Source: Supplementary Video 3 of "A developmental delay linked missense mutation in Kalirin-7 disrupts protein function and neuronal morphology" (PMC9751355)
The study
Kalirin-7 is a Rac1 exchange factor found in dendritic spines. The authors overexpress wild-type Kalirin-7 or the variant E1577K, found in a patient with severe developmental delay, in cultured rat cortical neurons and compare them with mCherry controls.

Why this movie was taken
It is the E1577K example of a three-condition set (Video 1 mCherry control, Video 2 Kalirin-7). Red is the mCherry cell fill, showing cell shape and spines. Green is the calcium sensor GCaMP6, Z-scored per pixel (time average subtracted, divided by standard deviation), so it shows deviation from the mean, not absolute calcium. The bath contains NBQX and TTX (AMPA receptors and sodium channels blocked) and magnesium was withdrawn, to isolate calcium entry through NMDA receptors. Single panel, 63x. The methods state 10 frames per second; the printed clock runs 00:00 to 00:23 over 80 frames, apparently minutes:seconds, so the exact frame interval is unsure. No scale bar is visible.

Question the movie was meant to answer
In a neuron expressing E1577K, do calcium signals occur in spines, and where, when and how strongly?

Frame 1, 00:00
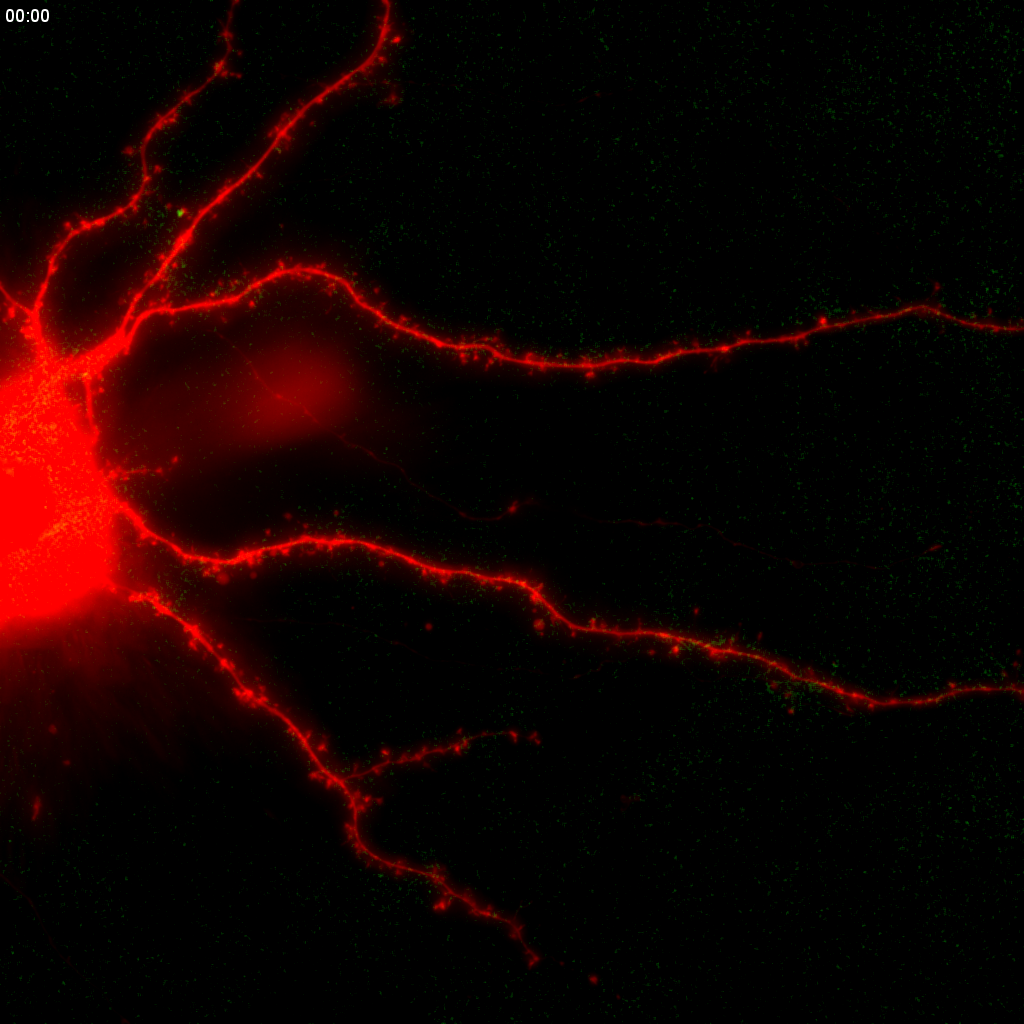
This is a cultured rat cortical neuron overexpressing Kalirin-7 E1577K. Its mCherry-filled soma sends out several long dendrites studded with spines, the small protrusions that receive most excitatory input. Normally, glutamate opens AMPA receptors, and the resulting depolarisation expels magnesium from NMDA receptors so that calcium can enter. Here NBQX silences AMPA receptors and TTX stops action potentials, while magnesium withdrawal lets NMDA receptors conduct at rest. The remaining drive should be spontaneous release of single vesicles, so a synaptic event should appear as a brief GCaMP6 rise in one spine, perhaps spreading into the adjacent shaft. Kalirin-7 activates Rac1, which shapes spine actin, and other work links it to NMDA receptors containing GluN2B; the test is whether spines expressing the variant still signal, and how strongly.

At this moment the dendrites are mostly quiet. One compact GCaMP6 elevation sits beside a proximal dendrite near the soma, probably in a spine head, and a weak, diffuse one lies along the distal part of a lower dendrite. The enlarged distal dendrite shows no spine standing out from scattered pixel noise. Because the signal is Z-scored, quiet means near or below each pixel's own average, and one frame cannot show whether the compact signal is rising or decaying.

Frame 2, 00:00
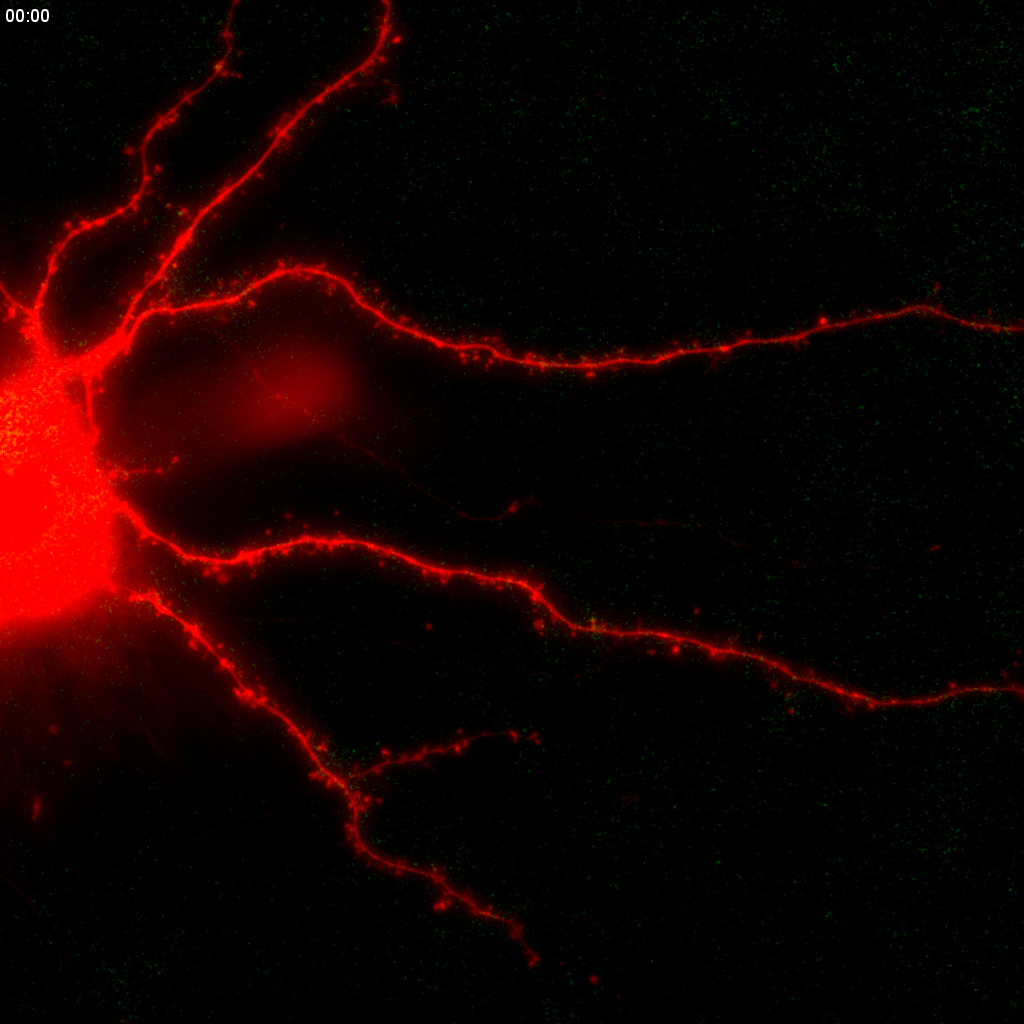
The spine signal beside the proximal dendrite has lost about two thirds of its height within one frame, so the first frame probably caught it near its peak or already decaying. Such a quick, local fall fits a single synaptic event: once the NMDA receptors close, pumps, buffers and diffusion through the neck clear calcium from the tiny head, and the decay seen here also includes calcium unbinding from GCaMP6. One high frame cannot exclude noise, though the remaining trace at the same spot argues against it.

The weak elevation along the distal lower dendrite has also faded. Closer to the soma on that same dendrite, just past its bend, a small GCaMP6 rise now appears at a spine, while the neighbouring shaft stays dark. If it persists, a second, separate synapse is being activated, as expected when vesicles are released independently without action potentials. The distal part of the upper dendrite remains quiet. The mCherry fill is one still image laid under the calcium signal, so it shows where spines are but cannot show whether they change shape.

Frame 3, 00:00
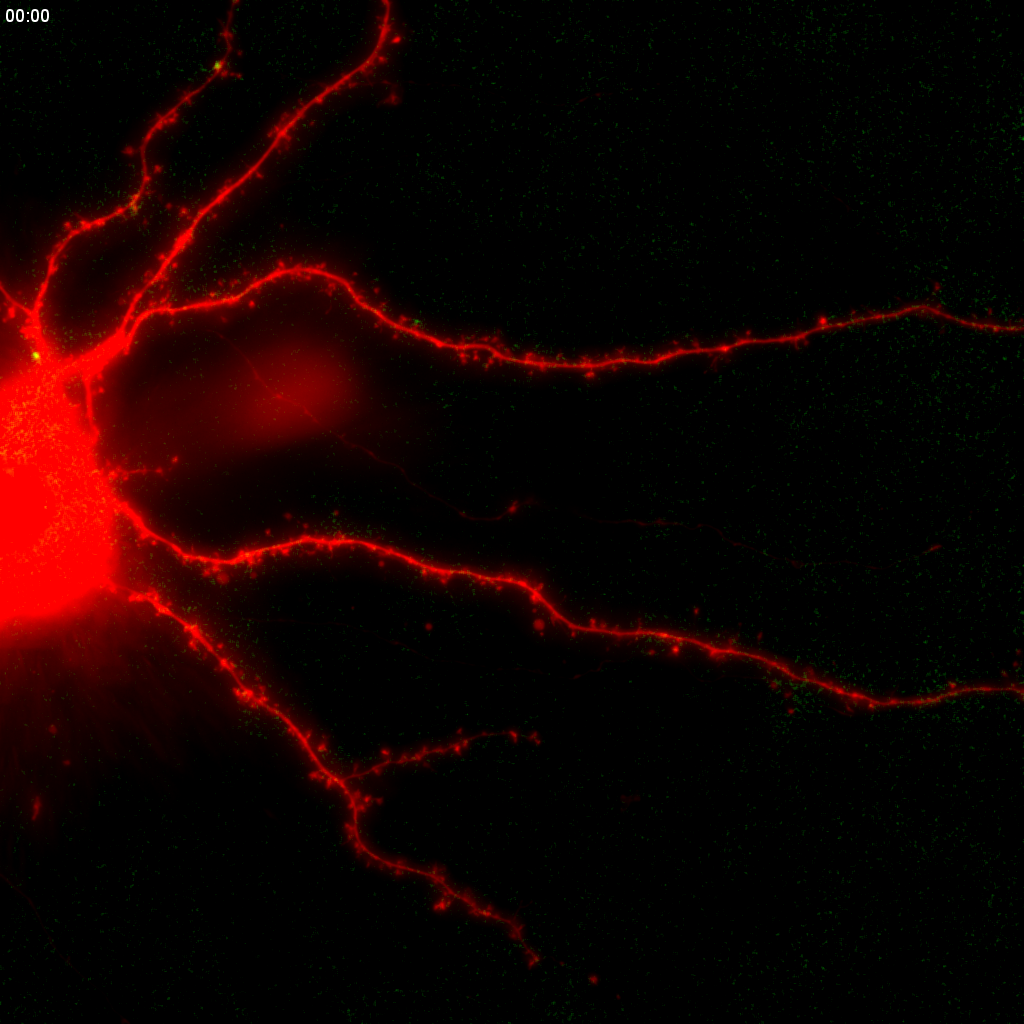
Several spines now signal at once, in places far apart. On the thin dendrite leaving the top of the soma, GCaMP6 rises compactly at a distal spine, where a trace was already visible a frame ago, and more weakly at a bend closer in. A third bright point sits at that dendrite's base, and a faint one lies beside the long upper dendrite. Dark stretches separate these sites, so a spike or dendrite-wide calcium wave is unlikely; independent vesicle releases opening NMDA receptors probably explain them, though one frame cannot confirm each.

The spine past the bend of the lower dendrite has faded, so its rise was either very brief or noise. Farther out, a diffuse elevation has strengthened around the dendrite. It extends beyond the mCherry outline, and Z-scoring can amplify dim, blurred light, so it may reflect a weak shaft signal or another process out of focus. The distal upper dendrite remains without a clear spine event.

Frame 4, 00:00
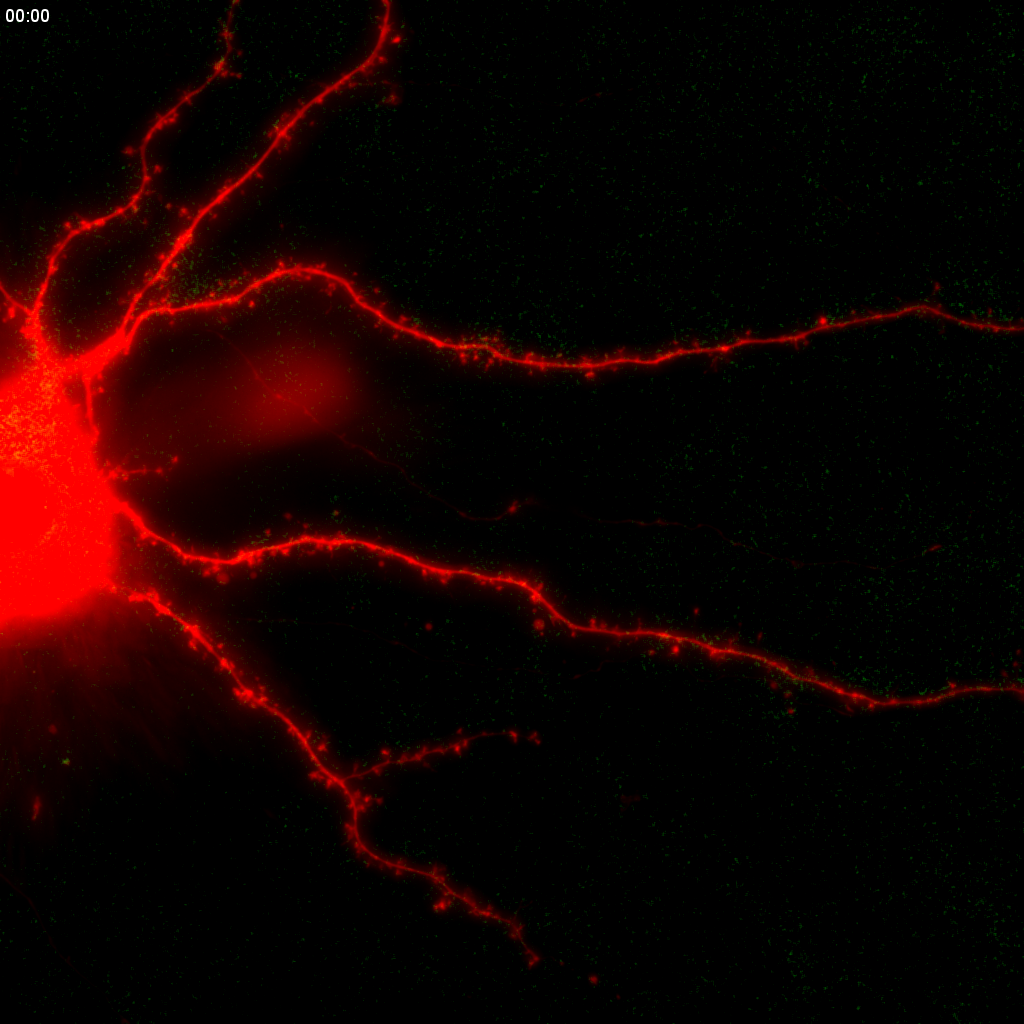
The spines on the thin upper dendrite have lost most of their calcium signal together: the bend is back at background, while the distal spine and the point at the dendrite's base keep about a quarter to a third of their GCaMP6 rise. The faint point on the long upper dendrite has gone. NMDA receptor currents outlast AMPA currents, and GCaMP6 releases calcium slowly, so such quick but incomplete falls fit small events caught partway through their decay if frames are about 0.3 s apart, as the clock indicates. At 0.1 s they would be surprisingly fast. The remaining traces make noise an unlikely source of the two stronger signals.

Activity has moved elsewhere. A small compact rise appears below the soma, away from any clear dendrite, so its owner is uncertain. This shifting pattern favours independent release at scattered synapses. The diffuse signal on the outer lower dendrite has shifted a little closer to the soma rather than disappearing, while another haze appears between two proximal upper dendrites, probably from out-of-focus processes. The distal upper dendrite still shows only noise.

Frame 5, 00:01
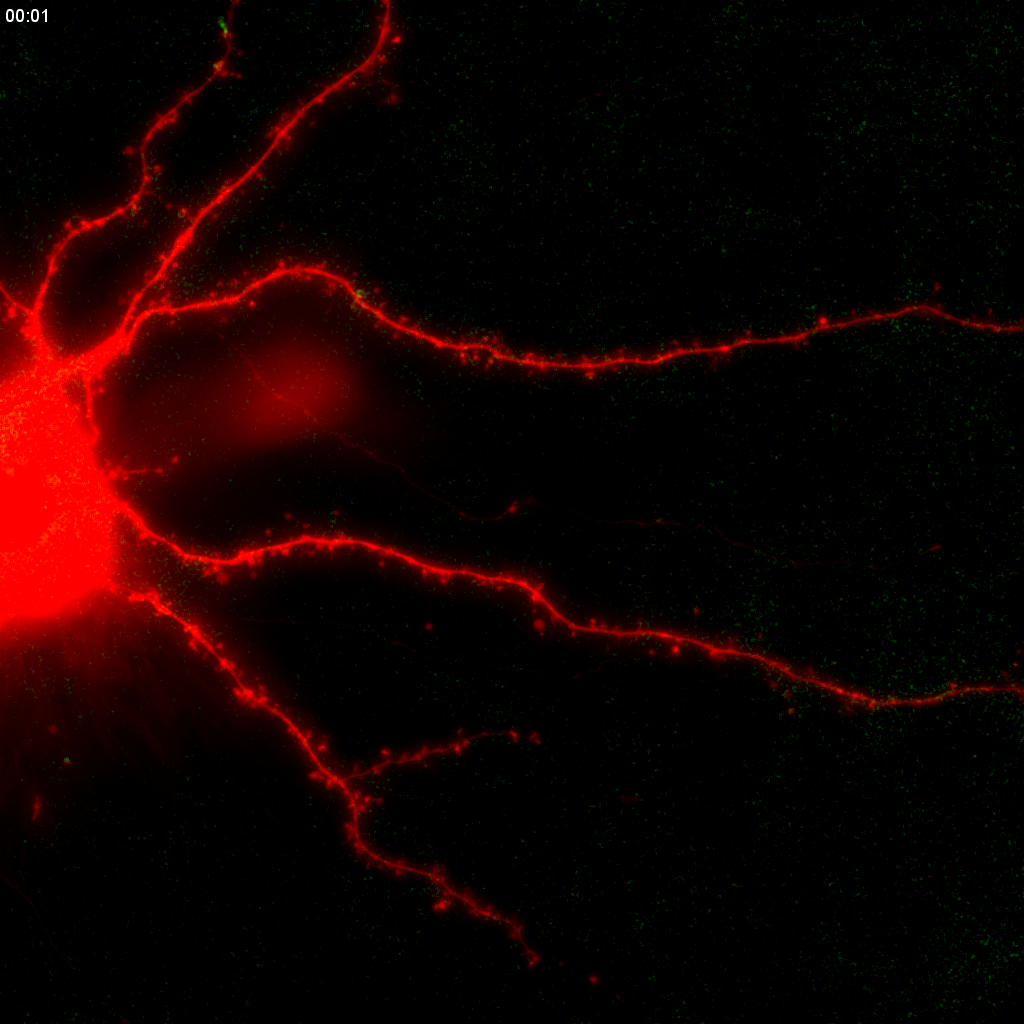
Calcium entry has shifted to other synapses. The clearest GCaMP6 rise is now near the far end of the thin upper dendrite, compact and beside the shaft. A weaker one marks the spine slightly closer to the soma that signalled two frames ago, falling to about a quarter of its height in between, so that synapse may have released again. Another site lights up on the long upper dendrite just past its crest. The shaft between these places stays dark, so each probably reflects its own vesicle release opening NMDA receptors. The two neighbours on the thin dendrite could instead share a common input, which one frame cannot settle.

The spot below the soma is still present but slightly dimmer. A signal that stays in place looks less like noise, although its owner is still unknown. The haze between the proximal dendrites has largely faded. The outermost lower dendrite carries a weak elevation along its course without any spine standing out, and the distal upper dendrite shows only scattered, shifting speckle.

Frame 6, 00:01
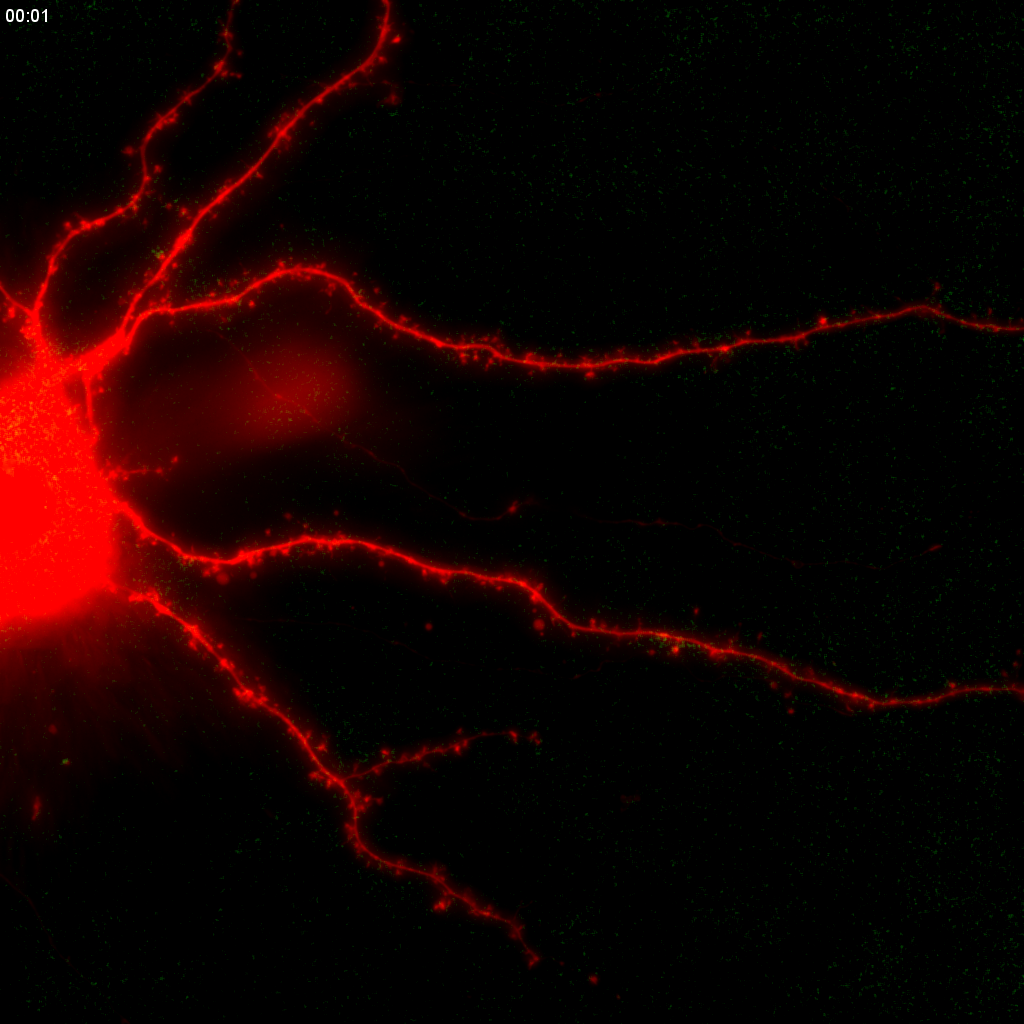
Calcium entry has moved to the lower dendrite beyond its bend, where GCaMP6 now rises weakly in a small spine and in a short stretch of shaft beside it. Signal in both compartments fits calcium, or calcium-bound GCaMP6, leaking through the spine neck after NMDA receptors open, although several neighbouring spines or receptors on the shaft could give the same pattern. The rest of that dendrite carries only haze, so the event is confined and is not a dendritic spike.

A compact rise appears beside the proximal upper dendrite, perhaps in a spine there. The spines on the thin dendrite and the site past the crest of the long upper dendrite have both returned to background. The spot below the soma persists at an almost unchanged level for a third frame. That persistence argues against noise, but it is not yet the steady fall expected of simple calcium decay. The distal upper dendrite shows only shifting speckle, with no spine event.

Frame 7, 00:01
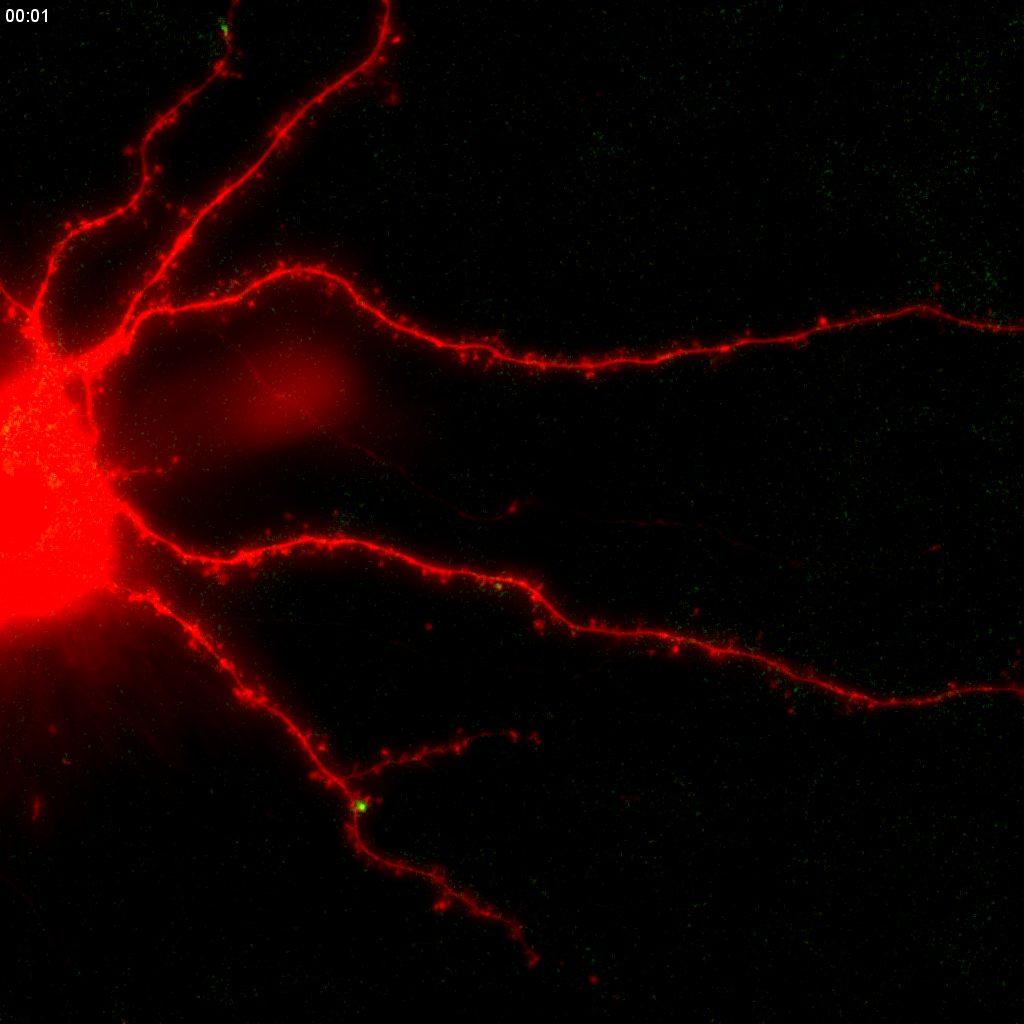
A spine on the lowest, branched dendrite has taken up calcium strongly. Just past the branch point, GCaMP6 jumps from background to one of the brightest compact signals so far within a single frame, while the side branch and the shaft on either side stay dark. This abrupt, confined onset fits a vesicle releasing glutamate onto one spine, with NMDA receptors opening and the neck holding most of the calcium in the head. Z-scoring means the rise is large for that spot, not necessarily large in absolute calcium.

A weaker rise near the far end of the thin upper dendrite lies close to the site active two frames ago, so the same synapse may have been reactivated. Another faint point marks a possible spine just before the bend of the lower dendrite. The spine-and-shaft signal beyond that bend has gone, as has the proximal upper one, and the spot below the soma is nearly gone. The haze near the end of the long upper dendrite matches no spine.

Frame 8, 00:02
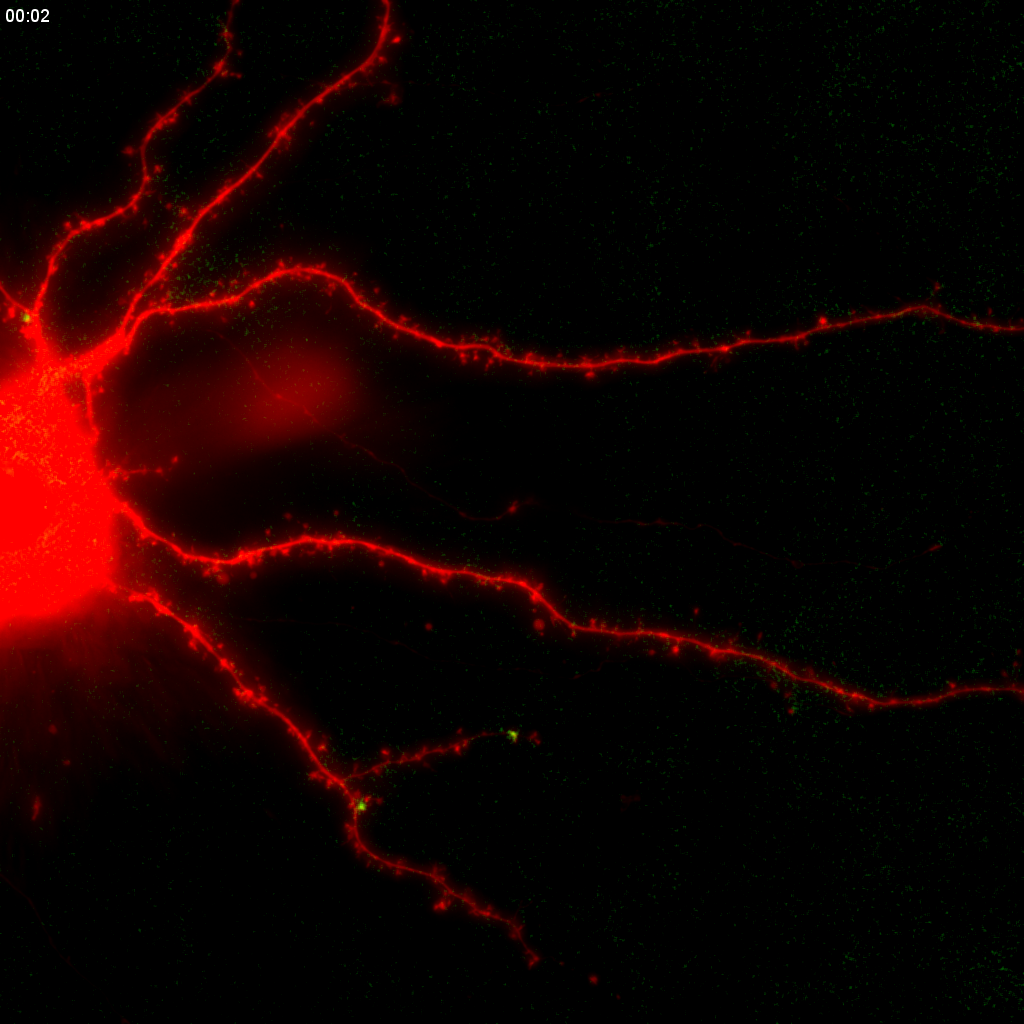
The spine just past the branch point still holds calcium, but its GCaMP6 signal is smaller than a frame ago. A sharp onset followed by a slower fall in the same place is what one NMDA receptor event should produce, and it makes noise unlikely here. A second spine, near the tip of the side branch, has now risen strongly while the shaft between the two stays dark. Calcium therefore did not visibly travel along the dendrite, and separate vesicle releases are the simpler reading, although a shared presynaptic axon remains possible.

A compact rise has also appeared at the base of the thin upper dendrite. It lies several spine widths from the point that signalled there near the start, so it is probably a different synapse rather than the same one releasing again. The thin dendrite's far site and the point before the lower bend have gone, as has the spot below the soma. Haze has reappeared between the proximal upper dendrites and around the distal lower one, again without a spine shape. The distal upper dendrite shows only speckle.

